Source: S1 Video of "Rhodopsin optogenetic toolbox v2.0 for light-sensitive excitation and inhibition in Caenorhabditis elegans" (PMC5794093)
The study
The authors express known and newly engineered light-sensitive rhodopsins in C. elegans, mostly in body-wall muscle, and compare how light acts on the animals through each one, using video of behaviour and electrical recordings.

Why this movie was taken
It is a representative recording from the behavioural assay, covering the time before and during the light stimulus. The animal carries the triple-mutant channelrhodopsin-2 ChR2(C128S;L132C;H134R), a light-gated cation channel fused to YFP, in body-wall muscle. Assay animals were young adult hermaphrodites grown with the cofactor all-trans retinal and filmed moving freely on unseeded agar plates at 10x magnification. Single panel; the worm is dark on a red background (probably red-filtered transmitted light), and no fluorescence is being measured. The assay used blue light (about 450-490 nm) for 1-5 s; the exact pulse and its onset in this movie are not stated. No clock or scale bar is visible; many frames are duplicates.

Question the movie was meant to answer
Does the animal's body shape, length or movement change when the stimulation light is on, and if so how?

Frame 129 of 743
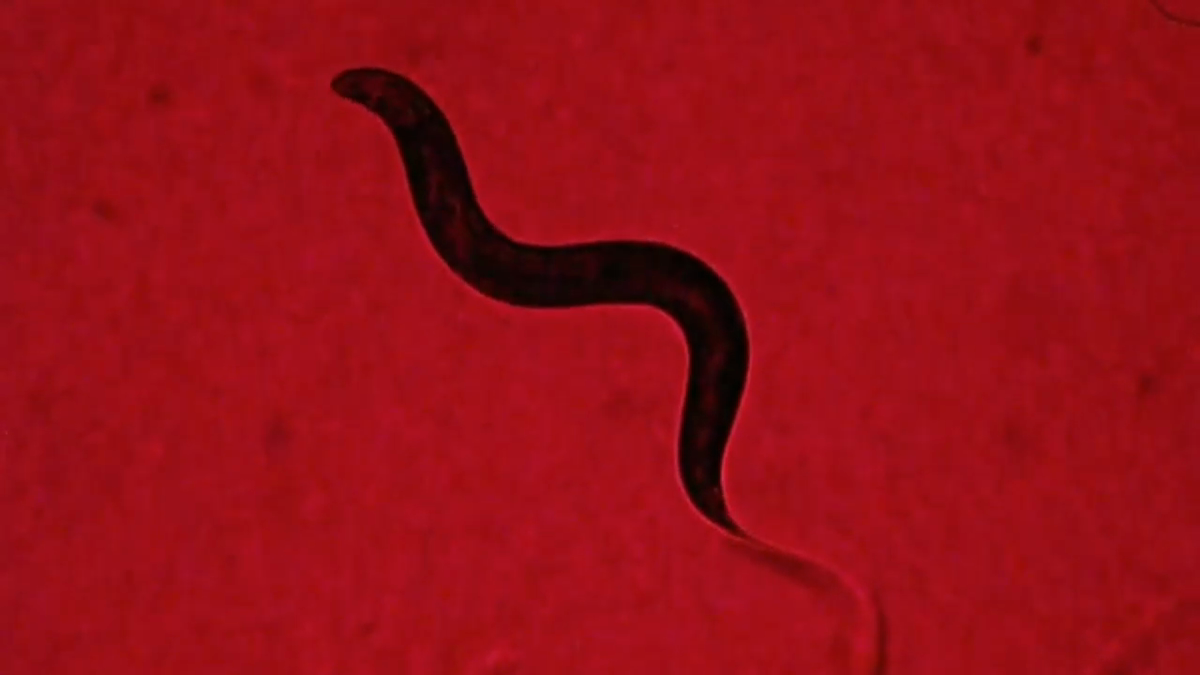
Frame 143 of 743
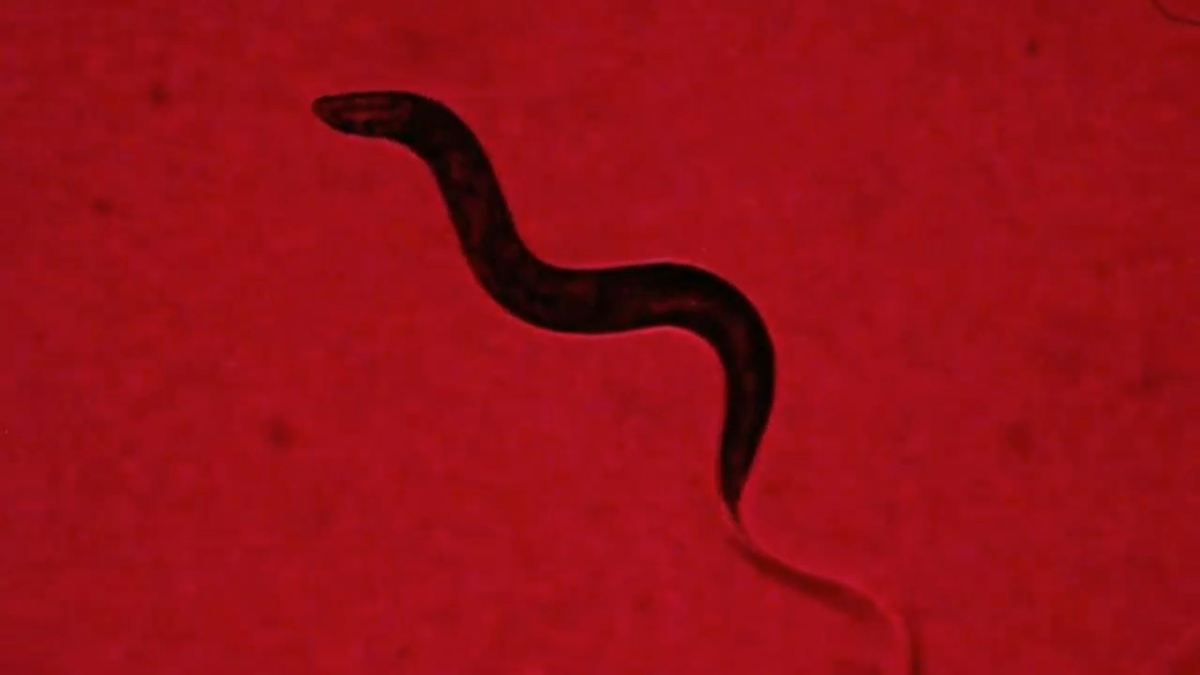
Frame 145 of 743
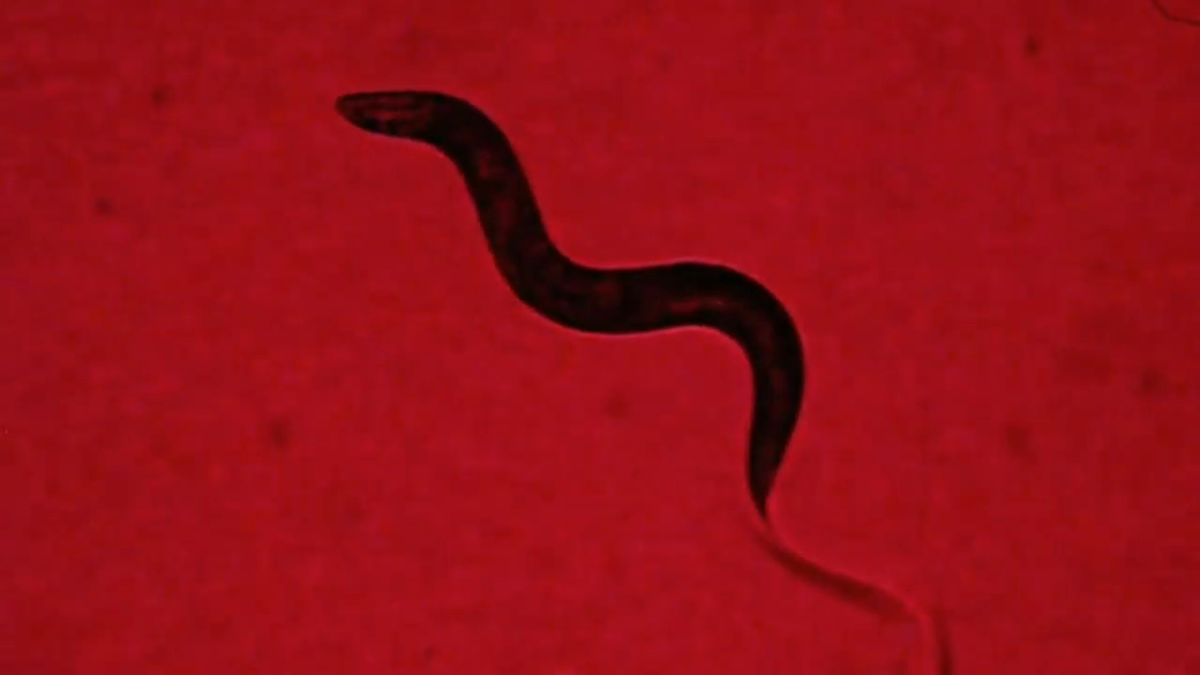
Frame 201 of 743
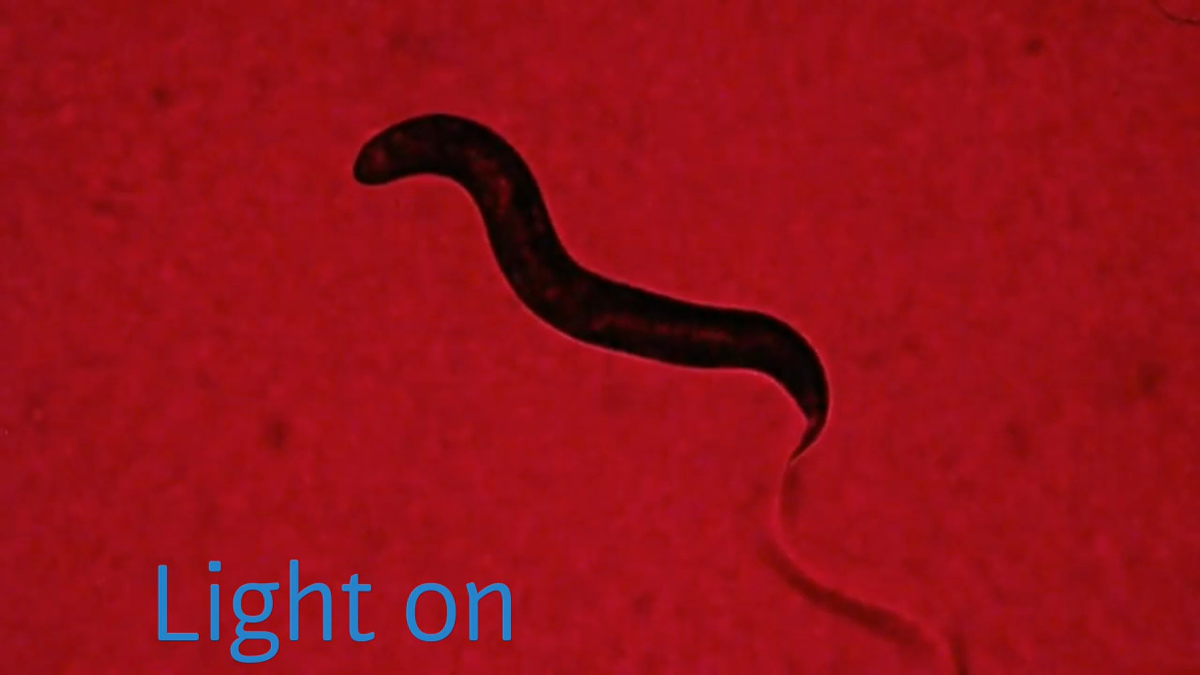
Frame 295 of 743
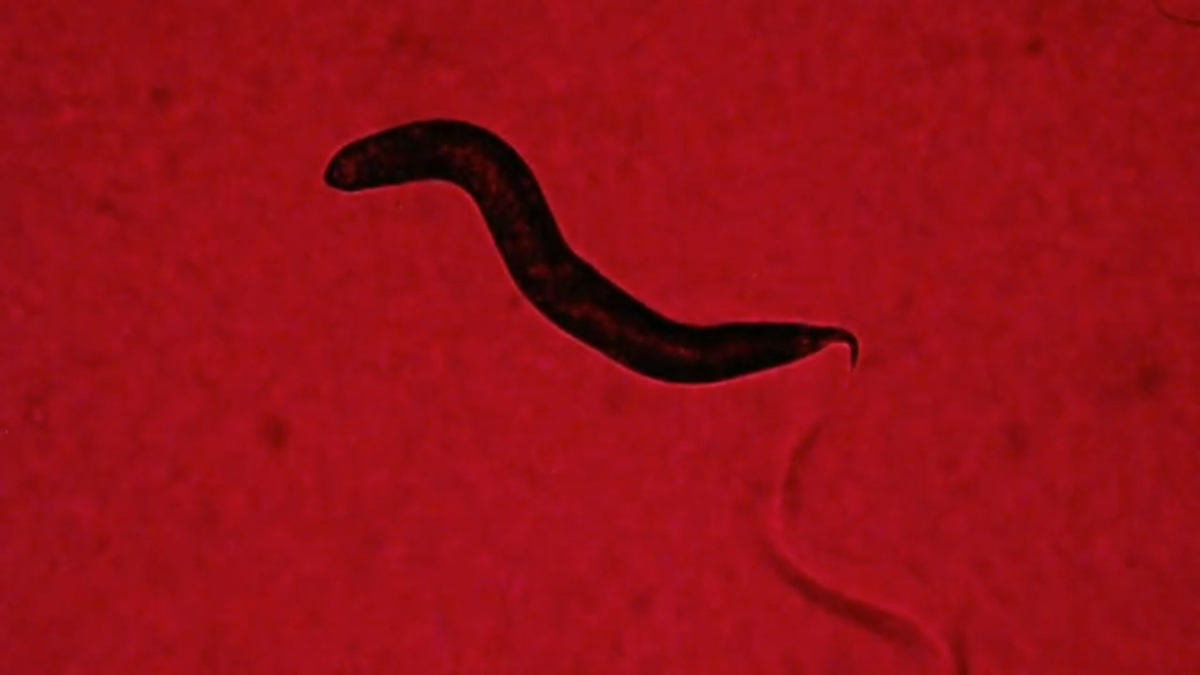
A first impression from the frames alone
The rear body reverses its curvature instead of simply straightening, and the mid-body bend appears to move tailward after the worm has shortened. Seen: at frames 172-201 the rear body still arches over and turns back toward its groove. By frames 214-235 the same region curves the other way, and the deepest point of the concave mid-body bend has shifted from about mid-body to the rear third while the groove stays still. Established: equal contraction of dorsal and ventral rows should flatten bends, not create one of opposite sign. Inference: a last forward-type bending wave, already in the motor neurons or stretch-coupled circuit, may have run to the tail after contraction had removed traction, so the body swung sideways instead of advancing. Alternatively, one muscle row won locally at the rear, through uneven channel expression or unequal muscle strength. The notes describe this as the bend opening, so the change of sign adds to them.

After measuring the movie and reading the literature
Contracted worm's rear still flips its bend
In one filmed worm, about thirty movie frames after light made the body shorten and crawling stop, the rear of the body swung over from one bend to the opposite bend and stayed there; what drove the swing is not known.

The decisive tests cannot be run: there is one depolarised animal and one stimulus, no second wave phase, no block of neuromuscular transmission, no view of muscle activity and no secure dorsal side. What follows is one event in one of one animals.

In that animal the rear body does more than straighten. After the light label appears (frames 159-217) the worm shortens by about 14%. At frames 181-189 the rear bend is weaker, -55 to -47 degrees, but keeps its old sign. It then crosses zero between frames 205 and 209 and reaches +52 degrees by 225, where it roughly stays to the end (+41 degrees at 743). Static jitter is about 1 degree, a second method agrees, and the background is still.

The description of a bend moving tailward needs narrowing. The mid-body peak stays at 40-44% of body length and flattens while a second bend of the same sign appears at 70-75%. Only the boundary between bends travels. It slowed before light, nearly stalled during shortening, then ran at 0.78% of length per frame and stopped. That restart is faster than all 86 overlapping pre-light windows, whose maximum is 0.538. So this is not simply the same wave carrying on.

Equal contraction of both sides should flatten a bend, so something was unequal. A remaining forward command or stretch coupling fits the tailward direction and the sign: published work reports that posterior circuits bend when the front is stopped, and that a held mid-body makes the posterior bend the same way (PMC5780042, a check, quoting Wen 2012). I give it about 40%. Uneven muscle strength or channel expression, released late as the tail left its groove, is nearly as good at 35%: the motion came in two bursts, the speed was unusual, and the bend persisted. A new motor event such as light avoidance gets 15%, because head and rear restart together at frames 189-193. The edge lengths restate the curvature and do not decide between these.

The two other movies hyperpolarise muscle or neurons. In neither does the rear angle reverse after light, but in the muscle movie more anterior regions do change sign, during and after light, so they are not a clean negative control.

The paper reports length only; Figs 1, 2, 5, Table 1 and S1-S3 Figs show no posture measure. The reversal is real, unreported there, and of modest interest; its cause is open.

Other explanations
1) Static row imbalance plus late release from the groove, about 35%. For: two bursts with a fast tail swing at 207-215; speed outside the pre-light range; bend stable to frame 743; the strain carries an extrachromosomal array, where mosaicism is expected, although the authors chose low-mosaic lines. Against: the rear rests near -55 deg with its old sign at full contraction, and the lower edge also shortened at first. Sticking was not measured.
2) A new body-wide motor event, such as light avoidance, about 15%. For: head and rear restart together at 189-193; head bend (8-30 %L) deepens from -71 to -94 deg; faster boundary. Against: head motion could be torque balance against the tail. No no-retinal or lite-1 movie to test it.
3) Passive recoil or unbending, about 6%. Against: would tend to zero, not +50 deg.
4) Tracking, stage or editing artefact, about 4%. Against: visible by eye, two midline methods, still background.

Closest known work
Nearest opened: PMC5780042 (Fouad 2018). Same: posterior bending continues, sometimes faster, when the front is inhibited; it cites Wen 2012 that an immobilised mid-body makes the posterior take the same curvature direction. Differs: regional muscle or neuron inhibition or lesions, not whole-body muscle depolarisation. 
What is left as new: one example of a delayed rear sign reversal after whole-body light-driven contraction. 
Wen 2012 (PMC3508473): not openable, known only as quoted. 
PMC8560089 (Ji 2021; opened by keyword): transient muscle inhibition; no muscle-ChR2 passage found. 
PMC6173582 (opened): bending waves and dorsal bias during motor-neuron, not muscle, stimulation. 
PMC4731793, PMC11317515: abstracts only, light-driven contraction with no posture result stated.

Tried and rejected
Rejected: straightening only; light-off response (rear is +46 deg at frame 219, the first unlabelled frame decoded); stage movement; thin-tail end effects. Rejected from the original claim: travel of the mid-body bend itself. Withdrawn from my first draft: edge lengths as evidence of reciprocal muscle action (not independent of curvature; upper/lower labels also swap before frame 125, so pre-light means are approximate), and the statement that bends simply freeze or fade in S2. Failed: assigning dorsal and ventral. Eight literature searches found no curvature record of whole-body muscle depolarisation; this is limited to open papers and titles/abstracts.

